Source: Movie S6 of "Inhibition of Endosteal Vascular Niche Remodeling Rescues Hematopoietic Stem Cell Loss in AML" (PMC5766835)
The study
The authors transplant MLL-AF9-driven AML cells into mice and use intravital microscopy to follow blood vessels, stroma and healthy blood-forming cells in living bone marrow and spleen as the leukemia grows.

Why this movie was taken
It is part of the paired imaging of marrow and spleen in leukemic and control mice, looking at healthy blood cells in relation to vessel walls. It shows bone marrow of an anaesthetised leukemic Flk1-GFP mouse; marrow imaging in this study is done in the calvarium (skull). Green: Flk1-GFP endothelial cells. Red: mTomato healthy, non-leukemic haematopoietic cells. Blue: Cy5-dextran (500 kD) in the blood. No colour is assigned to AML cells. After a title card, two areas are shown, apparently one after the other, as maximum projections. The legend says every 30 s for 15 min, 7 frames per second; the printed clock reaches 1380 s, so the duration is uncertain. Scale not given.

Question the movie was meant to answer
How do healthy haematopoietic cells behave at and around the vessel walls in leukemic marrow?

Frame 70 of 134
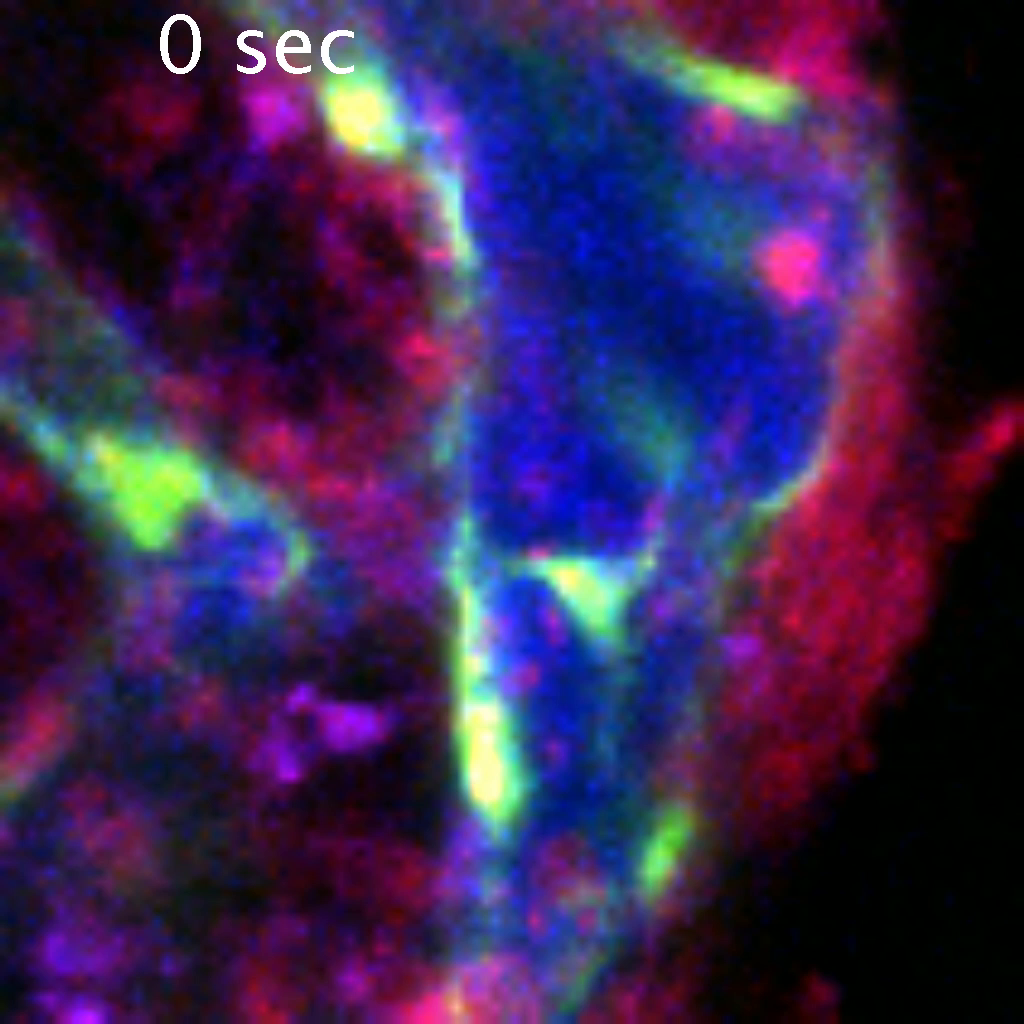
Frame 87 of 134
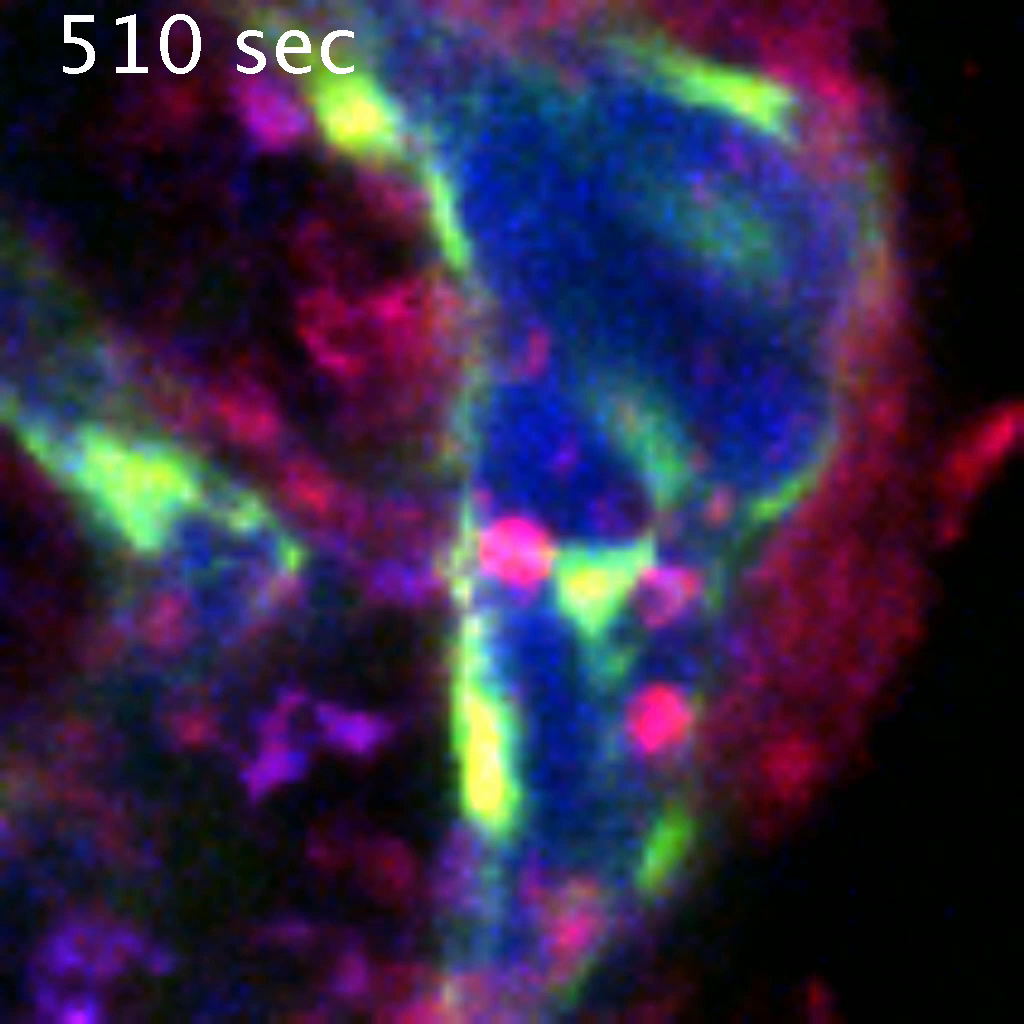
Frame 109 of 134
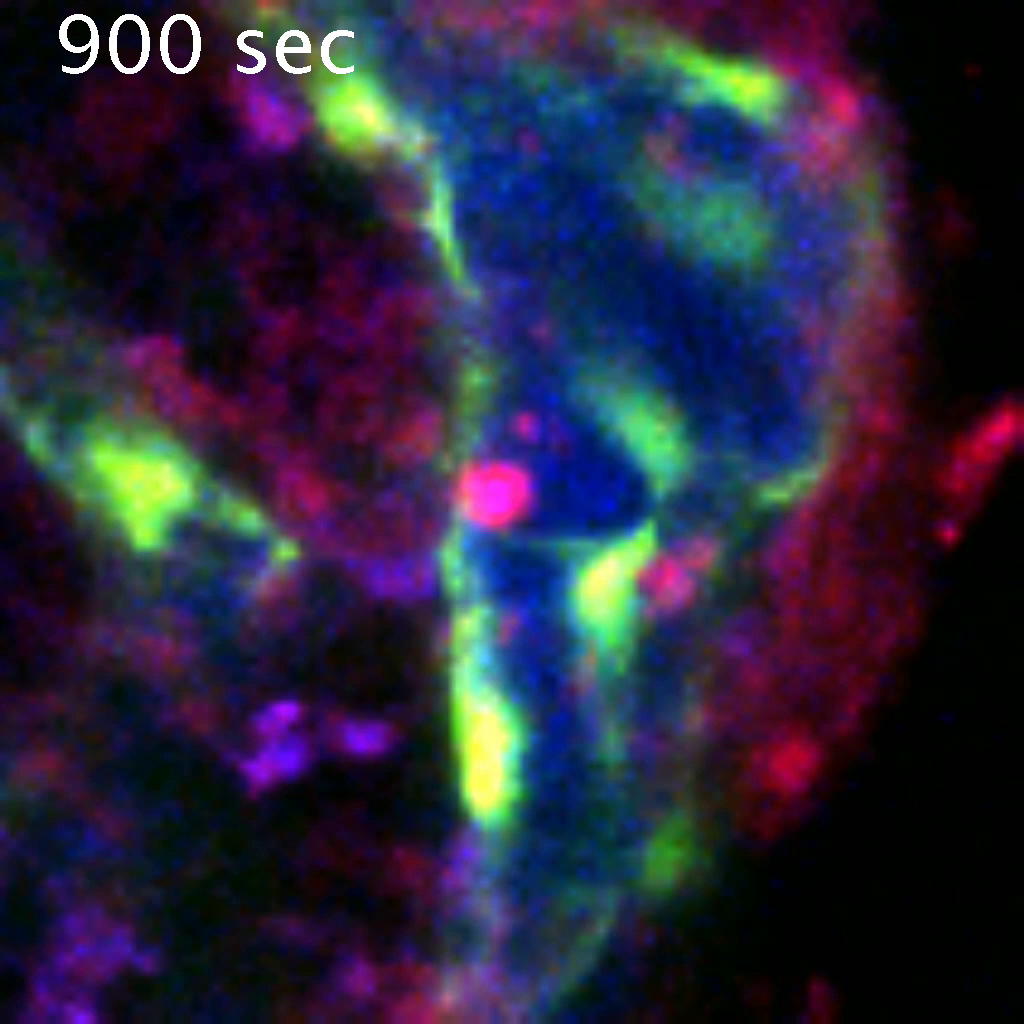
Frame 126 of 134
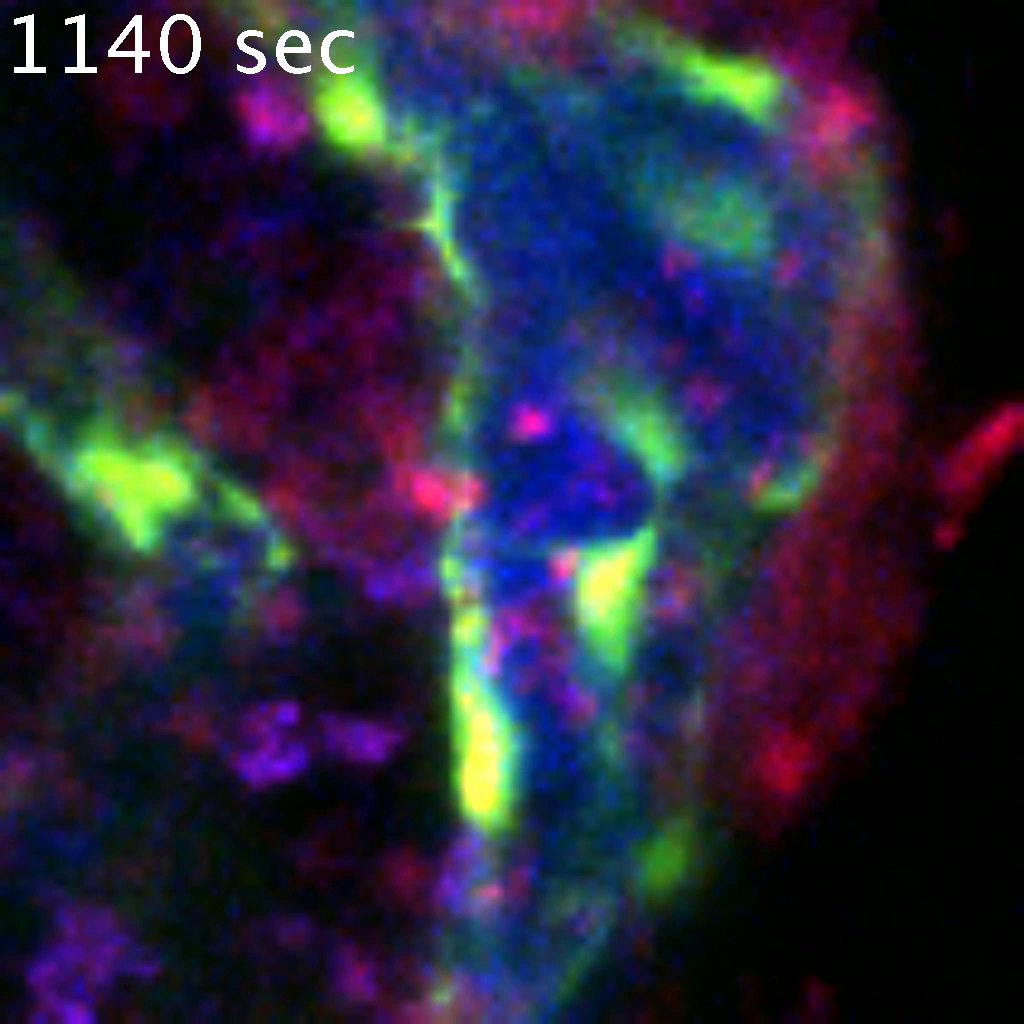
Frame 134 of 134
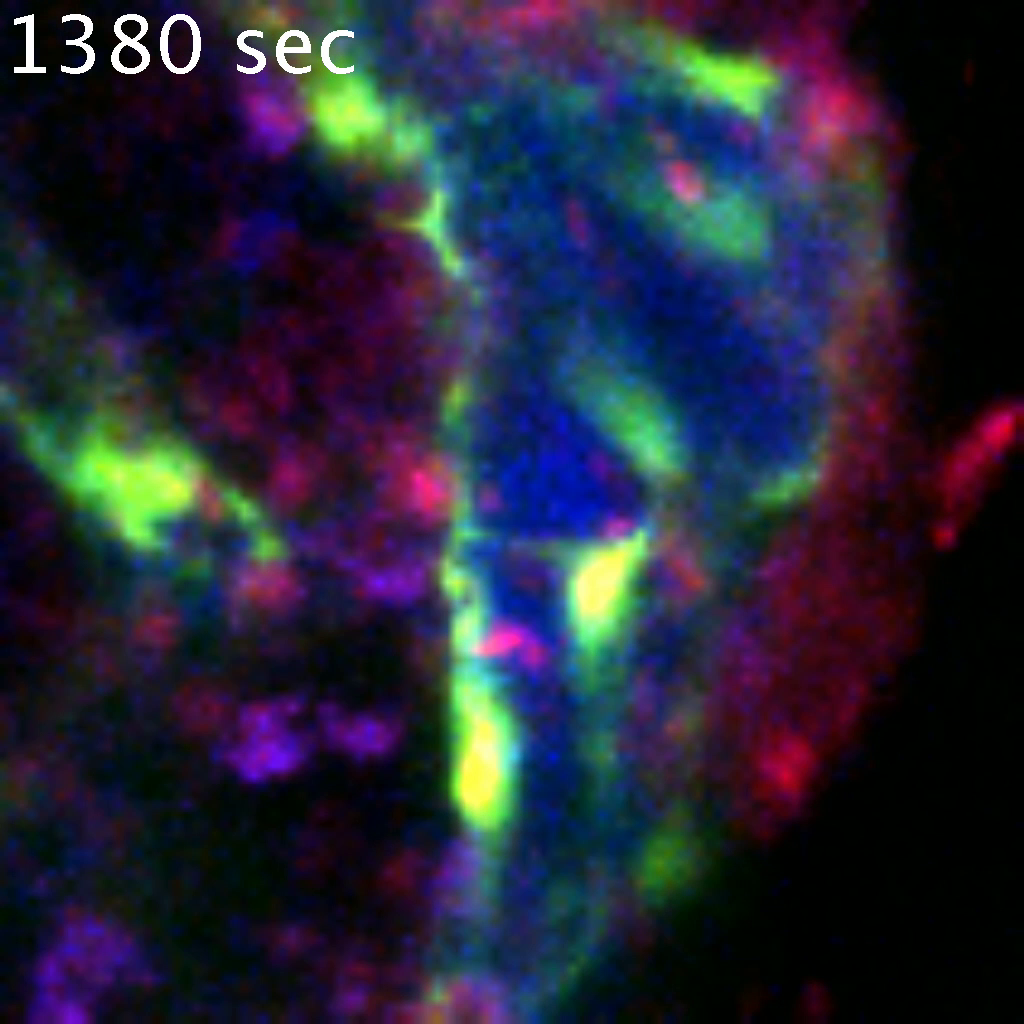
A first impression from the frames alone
An endothelial bridge across the lumen thins to a strand within about 15 minutes while cells jam against it. Seen: at 0-90 s the wedge has a broad GFP arm reaching the inner wall. Later the arm is a hair-thin strand, the wedge is narrower and more elongated, and the strand is still there at 1380 s. mTomato cells repeatedly stop at this mouth. Inference: this may be a transluminal endothelial bridge or pillar, as in intussusceptive splitting, pruning or branch remodelling, being stretched by cells or retracting by itself. It could act as a sieve that slows blood cells. Endothelial shape change this fast inside a perfused leukemic sinusoid is not covered by the background.

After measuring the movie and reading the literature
One vessel-spanning strand fades while focus drifts
In one leukemic mouse marrow vessel, a single thin green strand across a branch mouth fades over minutes, but the view also shifts in depth, so the movie cannot tell whether a bridge inside the vessel changed shape or slipped out of focus.

No depth data exist for this movie, so whether the arm crosses the vessel cannot be tested. The claim kept is narrow: one arm, in one field of one leukemic mouse, fades.

At a fork in a marrow sinusoid, a bright Flk1-GFP wedge sends an arm across the mouth of the inner branch. Arm signal averages 156 in the first 90 s (range 128-168), is 106 by 180 s and 53 at 1080 s, then recovers to about 75. The strand still reaches the wall at the end. Narrowing is secure in only 1 of 3 measured columns. The wedge lengthens, and the arm shifts up by about 18 px, while nearby structures shift 5-11 px.

The first reader's own refuter is largely met. Static haze and green signal away from the mouth drift through the movie; out-of-focus bodies brighten 1.4-1.5 fold and a wall cell loses a quarter of its signal. That wall cell fades during the same 90-180 s in which the arm drops, and the haze changes somewhat faster then. A depth shift of the projected stack would do all this.

A local contribution is still possible. Frame-to-frame arm changes do not follow the drift (correlation 0.04). The arm kept 0.31-0.44 of its early contrast at 180-330 s, against a minimum of 0.45 among 39 ridge points, but the controls were given a wider search, so this comparison leans toward the arm. A cell cluster lies on the arm just before the fast drop, yet only 1 of 4 periods with cells at mid-arm is followed by one. Cause is untested.

The sieve idea fails on counts: cells clear the arm line in 30-60 s, and red signal stays longer beside the wedge, with no arm (27 frames), than at the mouth (13 frames). A cell adhering to this wall and crossing it is the authors' own event.

Nothing similar was seen in 4 other movies. Fig 5J shows this field only from 870 s and does not mark the strand; Fig 2 shows sprouts into tissue. The Fig S5 image was not viewed. The nearest opened paper, PMC10706262, already describes endothelial bridges that thin and break in live zebrafish.

Commitment: depth drift alone about 50%; a real local change contributing about 45%; the arm spanning the lumen about 30%; bridge remodelled by passing cells about 10%. The original z-stack would decide.

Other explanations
1. Depth drift alone, arm being a strip of vessel roof/floor or crotch rim (about 50%). FOR: drift in GFP and haze, out-of-focus bodies brightening, wall cell fading on the same schedule; cells cross the line freely. AGAINST: no frame-to-frame correlation; arm loss large. 
2. Transluminal bridge stretched by cells or retracting (about 20%, part of the 45% above). FOR: joins wall to wedge in projection; one drop follows cell contact. AGAINST: 3 of 4 contacts without a clear fast drop; moves up, away from the branch that cells enter; partial recovery; depth unknown. 
3. Intussusceptive splitting or pruning (under 5%): no split, and no dextran dip along the arm; 23 min only. 
4. Bleaching (under 5%): mean green steady, 36.2 to 36.0; other GFP bodies brighten. 
5. Red bleed-through as sole cause (under 5%): may lift 120 s, but the arm is bright at 30-90 s too. 
6. Sieve (under 5%): longer retention where no arm exists.

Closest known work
PMC10706262 (opened at passages) is nearest: live zebrafish caudal vein plexus, thin endothelial bridges across the lumen without visible core that thin and break within an hour or two; pillars thought to favour branch points. Differs: embryonic fish, 3D and single-slice proof, bridges break, no leukemia. 
PMC5766835 (source, opened): sprouts that form and retract over minutes, toward tissue. 
PMC11496675 (opened at passages): Flk1-GFP marrow endothelial vesicles, raised in AML; no bridge in passages read. 
PMC6026200, PMC6533523, PMC8669669, PMC5598545: abstract openings only. 
Left as new, if real: one possible instance in mammalian marrow. None found in title/abstract searches.

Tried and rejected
Could not run: z-stack inspection, matched control, bridge versus no-bridge flow. 
Uniform translation as sole cause: about 6 px sideways, under 1 px vertical, against 18 px; non-rigid shifts of 5-11 px remain. 
A sharp field jump at 150-180 s: scores near median in field GFP and left vessel, raised in static haze, so not fully excluded. 
Wedge y-shift by cross-correlation flips between frames; not used. 
Red occupancy on the wedge may be bleed and is not counted. 
Thick dark core: no dextran dip along the arm. 
First occupancy script failed at plotting, rerun. 
Earlier claim that arm loss exceeds all other thin structures is withdrawn as a firm result because the test gave controls a wider search.

